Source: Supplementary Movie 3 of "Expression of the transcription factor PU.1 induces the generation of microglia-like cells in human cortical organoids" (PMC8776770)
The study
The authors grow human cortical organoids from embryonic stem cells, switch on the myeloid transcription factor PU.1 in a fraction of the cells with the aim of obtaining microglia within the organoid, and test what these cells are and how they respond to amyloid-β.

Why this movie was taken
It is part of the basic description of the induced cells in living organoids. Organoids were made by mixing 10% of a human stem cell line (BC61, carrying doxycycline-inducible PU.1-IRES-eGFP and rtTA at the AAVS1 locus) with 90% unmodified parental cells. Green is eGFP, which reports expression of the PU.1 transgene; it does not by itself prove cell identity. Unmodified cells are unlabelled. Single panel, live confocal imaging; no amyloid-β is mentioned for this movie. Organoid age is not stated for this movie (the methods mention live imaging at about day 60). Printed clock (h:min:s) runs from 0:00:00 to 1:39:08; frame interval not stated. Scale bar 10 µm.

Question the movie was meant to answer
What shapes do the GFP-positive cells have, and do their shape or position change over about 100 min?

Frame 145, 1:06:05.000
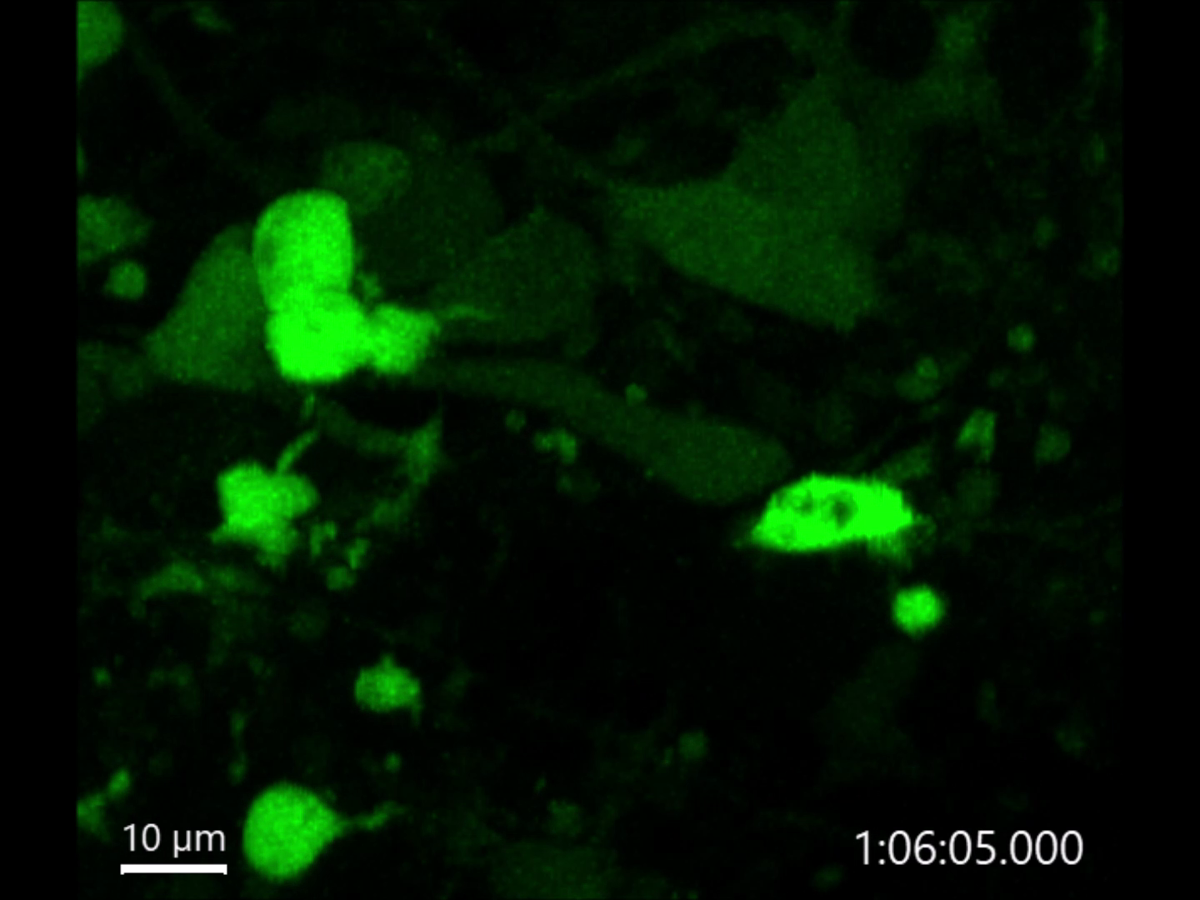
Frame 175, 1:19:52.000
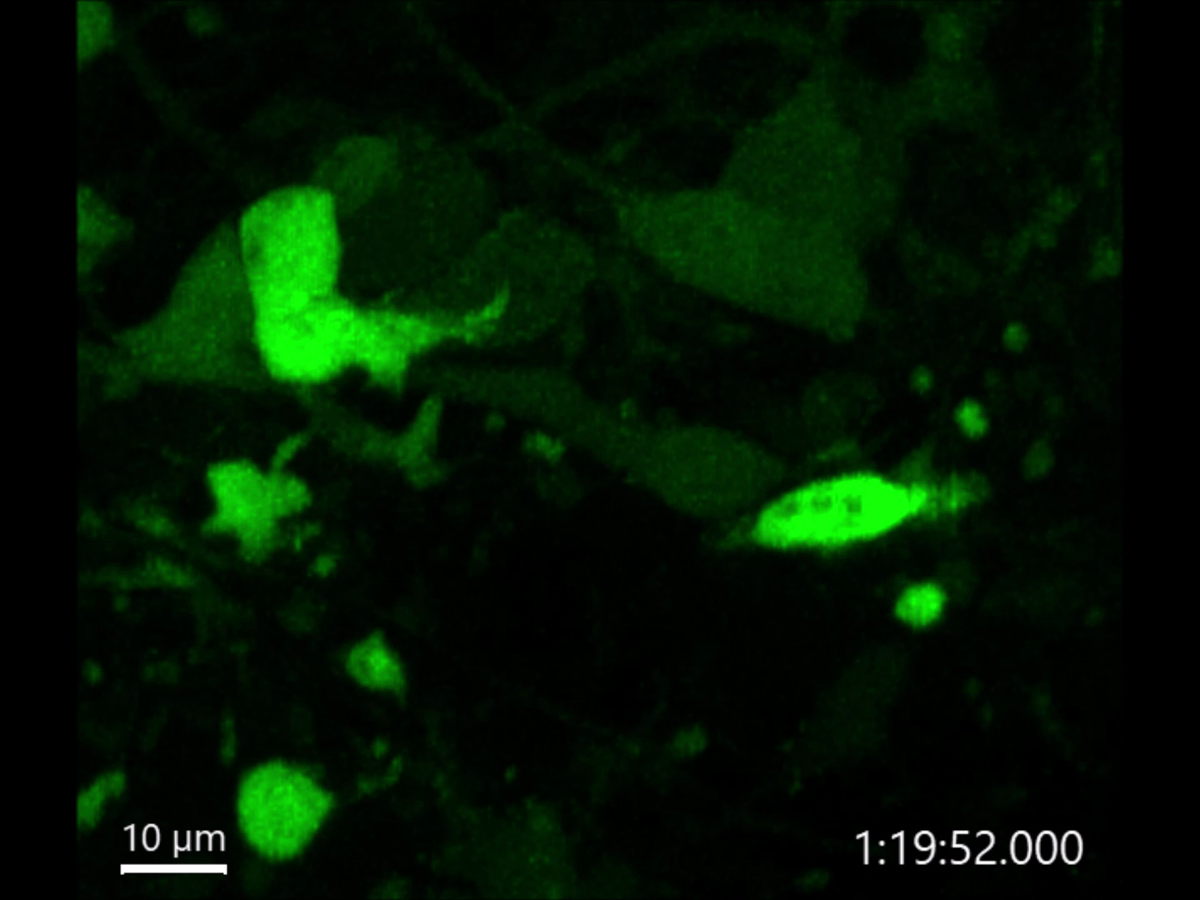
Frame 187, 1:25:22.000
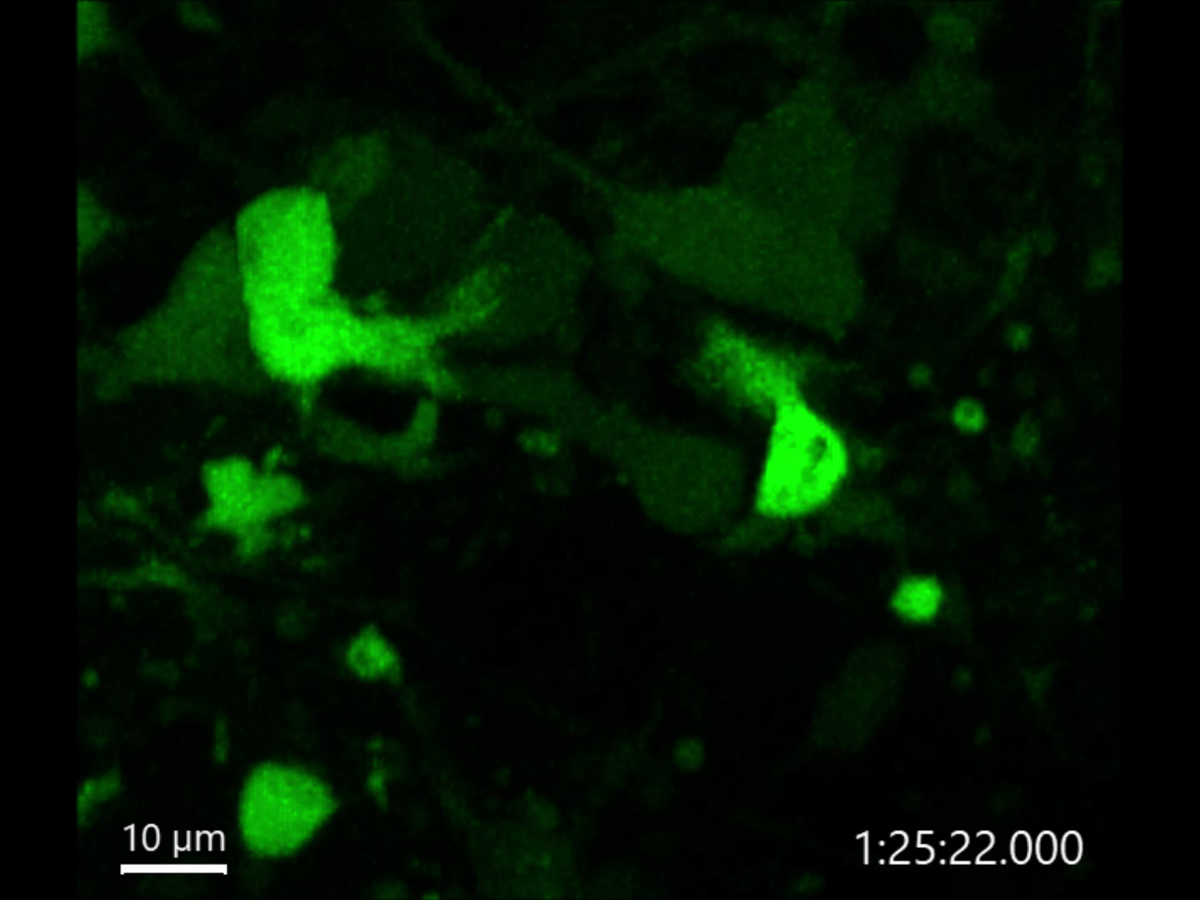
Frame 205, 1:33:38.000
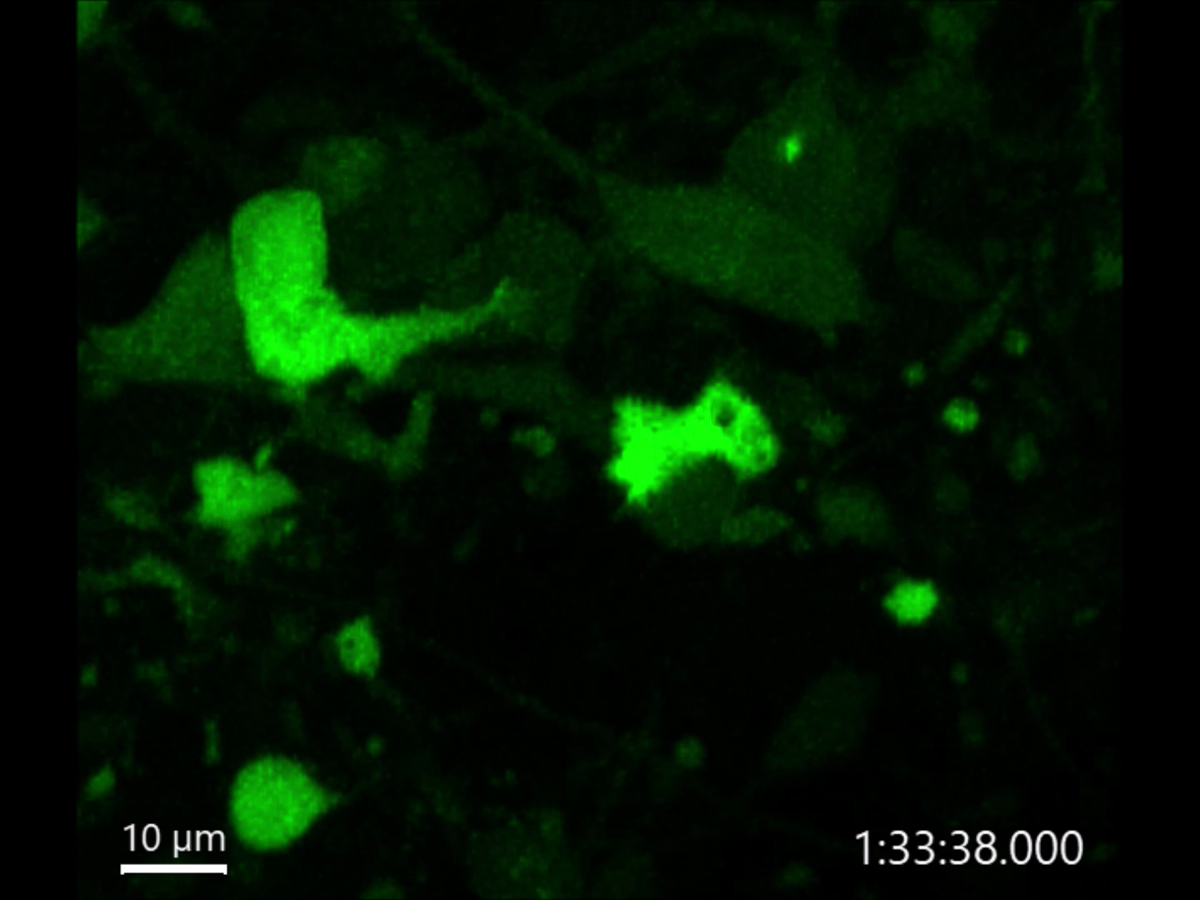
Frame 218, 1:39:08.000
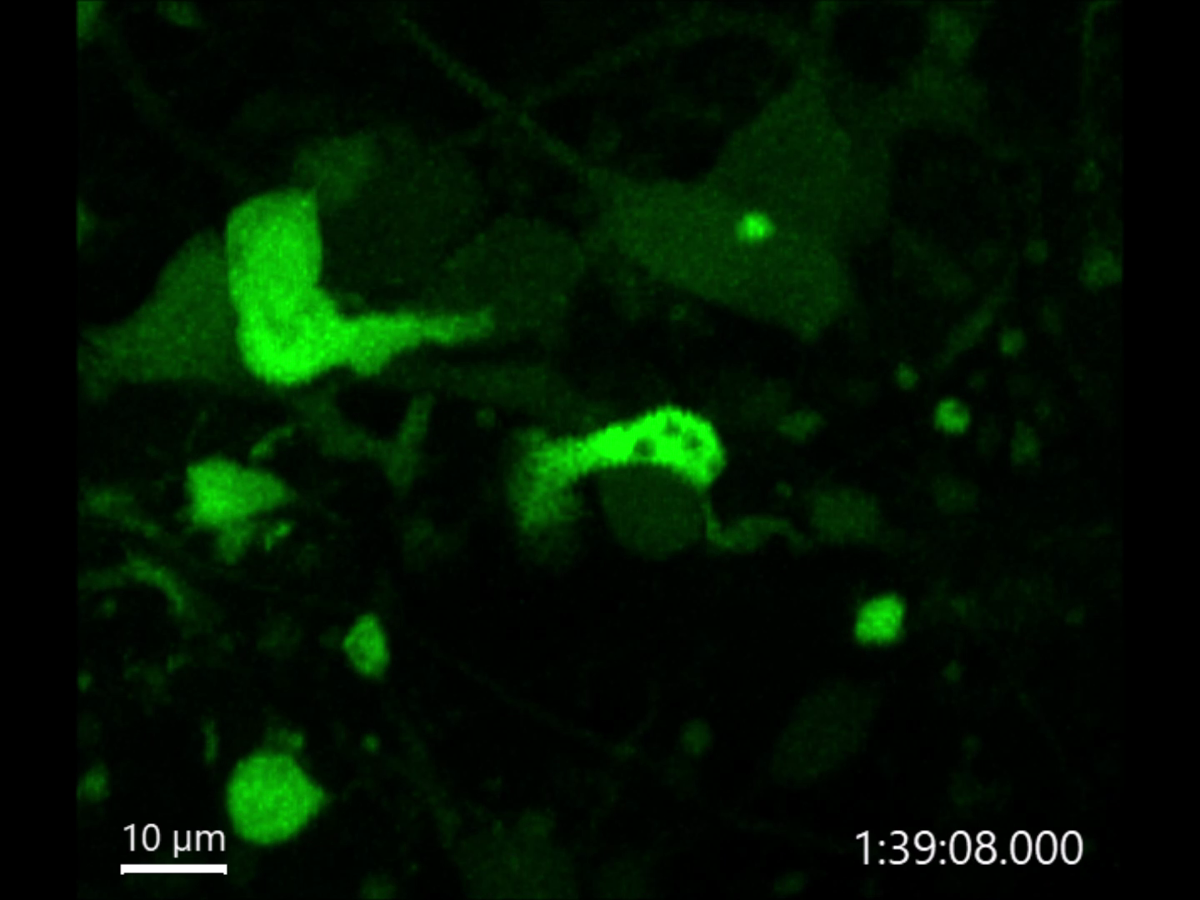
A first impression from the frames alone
The dim bulb rounds up before the vacuolated cell wedges against it. Seen: up to 1:19:52 the bulb is a club continuous with a thick process. By 1:25:22 it is nearly spherical, about 10 µm wide, and its link to the process is hard to see. The vacuolated cell settles between bulb and process only from 1:33:38. Rounding therefore precedes the draping, though it coincides with the vacuolated cell's turn. Inference: the bulb may be a soma or swollen process that is injured, retracting or detaching and that attracts the cell. Alternatively, the cell's turning may release or deform it. Microglia are known to be drawn to damaged neurites and can displace or strip neuronal contacts, but the identity of both cells is unknown here.

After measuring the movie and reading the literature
A bulb rounds once beside a crawling cell
In one event, the swollen end of a dim cell became moderately rounder as a bright crawling cell already lying beside it swung around it; no swelling or cut was seen beforehand, and whether the crawler caused the change is untested.

A long, dim GFP cell ends in a club-like bulb. Late in the movie a bright, vacuolated, crawling cell turns and drapes over it. The first reader saw rounding before draping, thought the link to the process was fading, and suggested an injured or detaching bulb that attracts the crawler.

Two tests come out against any strong claim. The bright cell touched the bulb in three episodes before draping, yet clear rounding followed only one (the first is poorly measured). Across 22 intervals, bulb-edge motion did not follow bright-cell motion (Spearman 0.23, p = 0.31). Everything below concerns one bulb and one event.

The rounding itself is seen. The 222 frames hold 37 images 2.75 min apart. Aspect ratio, 1.5-1.8 over the preceding 25 min, falls from 1.64 at 1:19:52 to 1.35 at 1:25:22 and 1.21 at 1:28:07, then returns to 1.40 at 1:30:53. Width rises from 8.3 to 9.5 um while section area stays 85-90 um2, so no swelling is measured. The neck stays about 4 um wide and 0.65 as bright as the bulb through f199, and is visible to f202. It did dim slowly beforehand, and from f205 the bright cell hides it, so later detachment is unknown.

Rounding precedes draping, but not contact: the bright cell lies 1.0-1.6 um away from 66 min, is apposed at f181, and shares a flat edge at f193-199. From f109 to f199 the bulb's largest edge change coincides with the crawler's largest change, at f181-187. A second shift at f205 is partly masked.

I favour passive reshaping by the passing cell, at about 0.45. This is inference: force, depth and identity are untested, and at f187 the bulb is already rounder across a dark gap. Drift or rotation is a serious rival, because a large dim neighbour's section grew 73%. Spontaneous rounding is another. Injury-driven attraction has little support.

Supplementary Movie 4 offers no comparable encounter. The paper uses this field for motility and marks only the bright cells in Fig. 3c. The nearest work I opened shows microglial processes wrapping axons after they swell, without soma migration (PMC4916329), and microglia displacing terminals in fixed tissue (PMC4109015). What remains new is a single live example with its cause open, so interest is low.

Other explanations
(a) Rotation, focus or tissue drift shows another section of a little-changed bulb. For: neighbour's section grows 73%; regional drift. Against: abrupt within 1-2 intervals; the punctum stays put; neighbour changes little f175-f199 (323 -> 328 um2, though its aspect ratio reached 1.30 at f193). About 0.25.
(b) Spontaneous rounding or retraction of the dim cell's end, crawler incidental. For: gap at f187, earlier neck dimming, 2 of 3 contacts without rounding, no motion correlation. Against: coincidence at f181-187. About 0.22.
(c) Injury, swelling or detachment that attracts the bright cell. For: it ends draped there; slow neck dimming. Against: no area gain, neck present while visible, contact before rounding, bright cell nearby from the start. About 0.08; a tear after f205 is untestable.
(d) Masking of the tip by the bright cell: does not explain f187, where a dark gap is seen; it does explain the hidden neck from f205.

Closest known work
Nearest opened: PMC4916329 (passages). Mouse slices: microglial processes reach axons swollen by activity, wrap and can pinch them off. Same: close wrapping of a bulbous neurite-like part. Differs: swelling came first, with 0-15 min delay, and no soma migration; here the whole cell moves, was already adjacent, and no swelling is measured.
PMC4109015 (passages): activated microglia appose neuronal bodies and displace inhibitory terminals in adult mouse, by EM. Same: displacement by apposition. Differs: terminals, fixed tissue; the authors themselves call for time-lapse.
PMC11326398, PMC4595283 (abstracts only): microglial processes on injured axonal swellings, fixed tissue.
Left as new: only one live example of a bulb changing shape beside a whole crawling PU.1-induced cell in an organoid, cause untested.

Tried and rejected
Neck loss: not seen up to f202. Swelling: no area gain. Masking as cause of rounding: dark gap at f187. General coupling of bulb motion to bright-cell motion: not found, so my earlier claim of steps timed to the crawler's moves is narrowed to one clear interval plus one partly masked. Limits: local registration in a check returned near-zero shifts and in a check failed late in the bulb box, so neither is trusted for drift correction; the punctum jumps among neighbours before f157 and moves 14 px down at f217; a check masks leaked at tp1, 2 and 10, and from f205 cover only the exposed part. The aspect ratio in a check was discarded. A check failed on an import.

